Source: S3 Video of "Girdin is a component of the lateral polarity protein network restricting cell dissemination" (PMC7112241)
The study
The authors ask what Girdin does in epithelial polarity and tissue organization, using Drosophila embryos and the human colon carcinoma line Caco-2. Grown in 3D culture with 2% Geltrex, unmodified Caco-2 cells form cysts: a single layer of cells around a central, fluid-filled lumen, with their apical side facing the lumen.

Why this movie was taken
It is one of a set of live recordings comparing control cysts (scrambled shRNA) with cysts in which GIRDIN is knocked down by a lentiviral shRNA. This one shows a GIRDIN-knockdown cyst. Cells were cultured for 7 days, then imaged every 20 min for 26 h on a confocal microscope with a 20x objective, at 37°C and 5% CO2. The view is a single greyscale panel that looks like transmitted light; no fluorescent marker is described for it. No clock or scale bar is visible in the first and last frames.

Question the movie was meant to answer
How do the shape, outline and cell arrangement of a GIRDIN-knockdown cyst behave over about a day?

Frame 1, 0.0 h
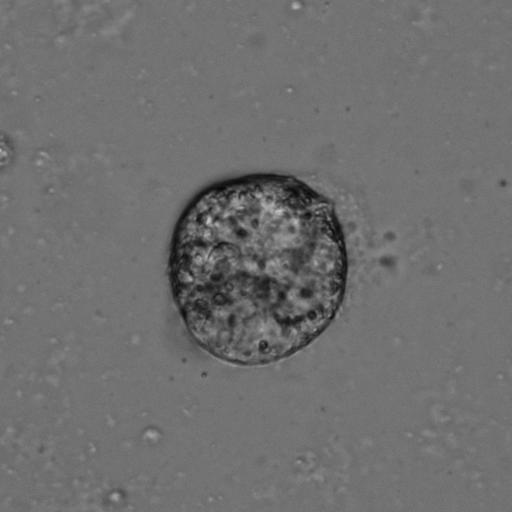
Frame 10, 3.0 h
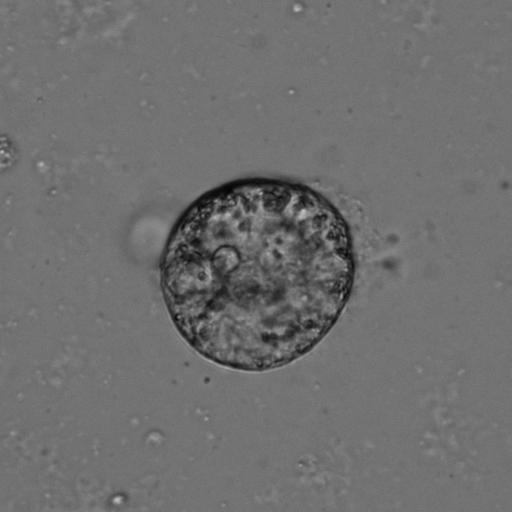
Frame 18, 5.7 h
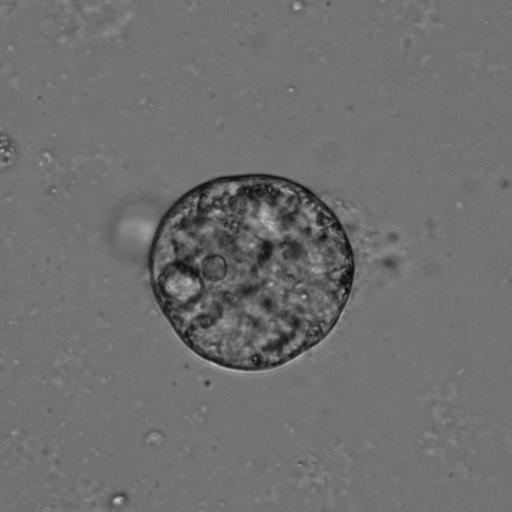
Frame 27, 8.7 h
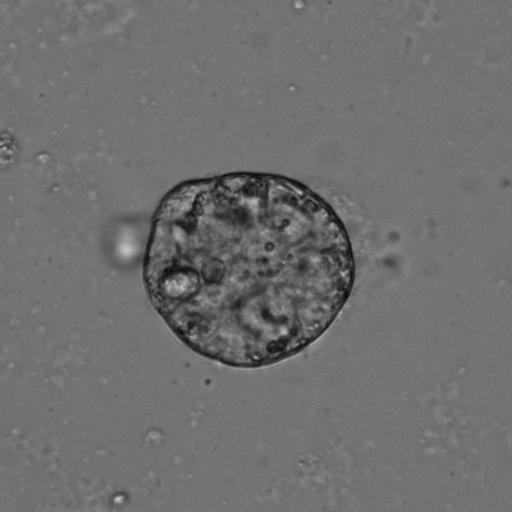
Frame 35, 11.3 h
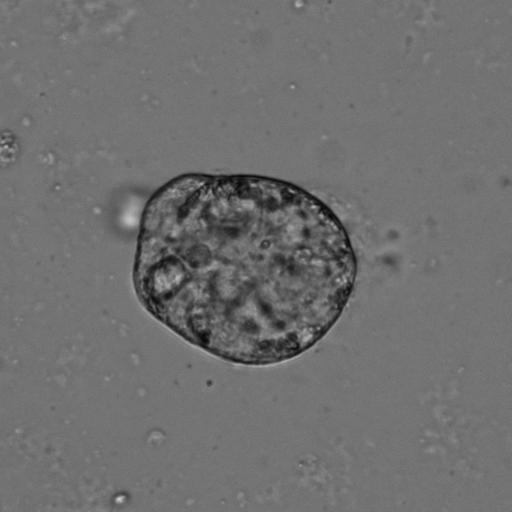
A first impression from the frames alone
A matrix-borne cluster seems to move toward the cyst before the lobe reaches it, suggesting the lobe pulls rather than pushes. The cluster is clipped by the field edge at the start. By about 14–20 h it is fully in view, and at 20.7 h it sits against the lobe. Most other debris seems to move less in the same direction, so stage drift may explain only part of the shift. A lobe pushed out by pressure should drive matrix outward. Approach fits inward traction on Geltrex, so the lobe may be dragging itself out and loading the waist in tension. The displacements are judged by eye, and the cluster could be a motile cell or at another depth.

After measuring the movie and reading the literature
Gel moves toward a budding cell lobe
In one movie, debris in the gel ahead of a lobe budding from a GIRDIN-depleted cyst moves steadily toward the lobe as it advances, which fits the lobe pulling on the gel, although part of the motion could be a push from something outside the picture.

The tests that would settle the claim cannot be run here: there are no beads, no z-stack, no force inhibitor, no wider field. Two that could be run went against the simplest pulling story. The left-side motion does not converge on the lobe, and an expanding source left of the frame fits the gel map slightly better than a lobe-body force pair.

The observation itself is sound. The granular cluster moves 21 px, roughly 14 µm, toward the cyst between frames 1 and 61, while far reference points move half a pixel. It moves with its surroundings: 18 of 18 particles that pass a forward-backward check on the lobe side go the same way, as do 144 of 144 tracked patches left of the cyst. It is a gel marker, not a wandering cell.

The gel shortens along x, close to the lobe axis, and widens across it (-2.45 and +2.01 px per 100 px), so drift or zoom is excluded. Beside the lobe, displacement is largest nearest to it late in the movie; elsewhere it decays from the left edge of the frame. Gel behind the body moves toward the lobe in 13 of 14 patches while the lobe grows, and the body shifts the same way. A push from off frame predicts the opposite there. The combination of force pair and off-frame push fits best, with the caution that it has the most parameters.

I therefore keep a narrower claim: in this one budding event, active pulling by lobe and cyst probably contributes, and pressure alone is a poor explanation of the gel ahead of the lobe. That pulling drives the lobe out, comes from its tip, or depends on myosin and integrins is untested. Tension in the waist is not shown: at separation the body moved about 26 px toward the lobe instead of springing back. Gel and lobe advance correlate over 3 h but not over 20 min or 1 h.

Nor is this shown to depend on GIRDIN. Control S1 pushes gel outward while swelling but later draws some inward; S2 draws gel in as single cells extend, without a steady axis.

The paper shows this cyst in Fig 5D and calls the event budding or extrusion; the passages, Figs 4 and 5 and S3 Fig contain no gel motion. Gel moving toward extending epithelial groups is known in collagen (PMC4499882). New is one case in a budding Caco-2 cyst.

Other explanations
1) Push or gel shift from the left, outside the frame (for example another growing cyst, not seen). For: left vectors fan out, displacement decays from the left edge in most rows, better fit than the force pair alone. Against: the late rise toward the lobe, gel and body behind moving left. Contributes 45%; sole cause 15%.
2) Whole-cyst contraction with the lobe following the axis. For: weak dipole at f1-f21; control gel also moves inward at times. Against: far stronger during lobe growth. 25% as a contributor.
3) Lobe pushed out by pressure. Against as the sole cause: gel ahead comes in. Pressure with traction, or with rival 1, is not excluded; the flank outflow fits growth. Sole cause 5%.
4) Stage drift or focus zoom. Against: opposite signs on the two axes. 2%.
5) Motile cell. Against: it moves with 18 of 18 checked particles. 3%.
6) Gel digestion, settling or tilt out of plane. Single plane only. 12%.

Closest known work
Nearest: PMC4499882 (opened in passages), Gjorevski 2015: in collagen, beads move incrementally toward extending epithelial cohorts and mammary branches, and less strongly for cancer cells. Same: inward motion ahead of a multicellular extension. Differs: beads, collagen, measured tractions, no GIRDIN, no budding off.
PMC8115695 (opened in passages): strongly anisotropic gel deformation toward mammary branch tips; luminal cells grow by pressure without resolvable deformation. Differs: back-and-forth motion, basal cells, collagen.
PMC7854660 (opened in passages): label-free collagen contraction toward spheroids, varying with position.
PMC7192581 (opened in passages): spheroid contractility from matrix displacement.
PMC5119889 and other Girdin papers (not opened): no listed abstract reports matrix traction in cluster detachment.
Left as new: one example of this gel motion around a multicellular bud leaving a GIRDIN-knockdown Caco-2 cyst in Geltrex.

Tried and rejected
Fixed-template tracking failed for some markers. The first cluster back-track stuck at the border and was replaced. Recoil at separation: not found. Convergence of left-side motion on the lobe: not found. Frame-to-frame coupling of gel and tip: absent at 20 min and 1 h. Off-frame push versus force pair: the push fits slightly better alone, both together best. A knockdown-specific inward pull: rejected, because control S1 also moves gel inward later. S4: too few reliable markers.

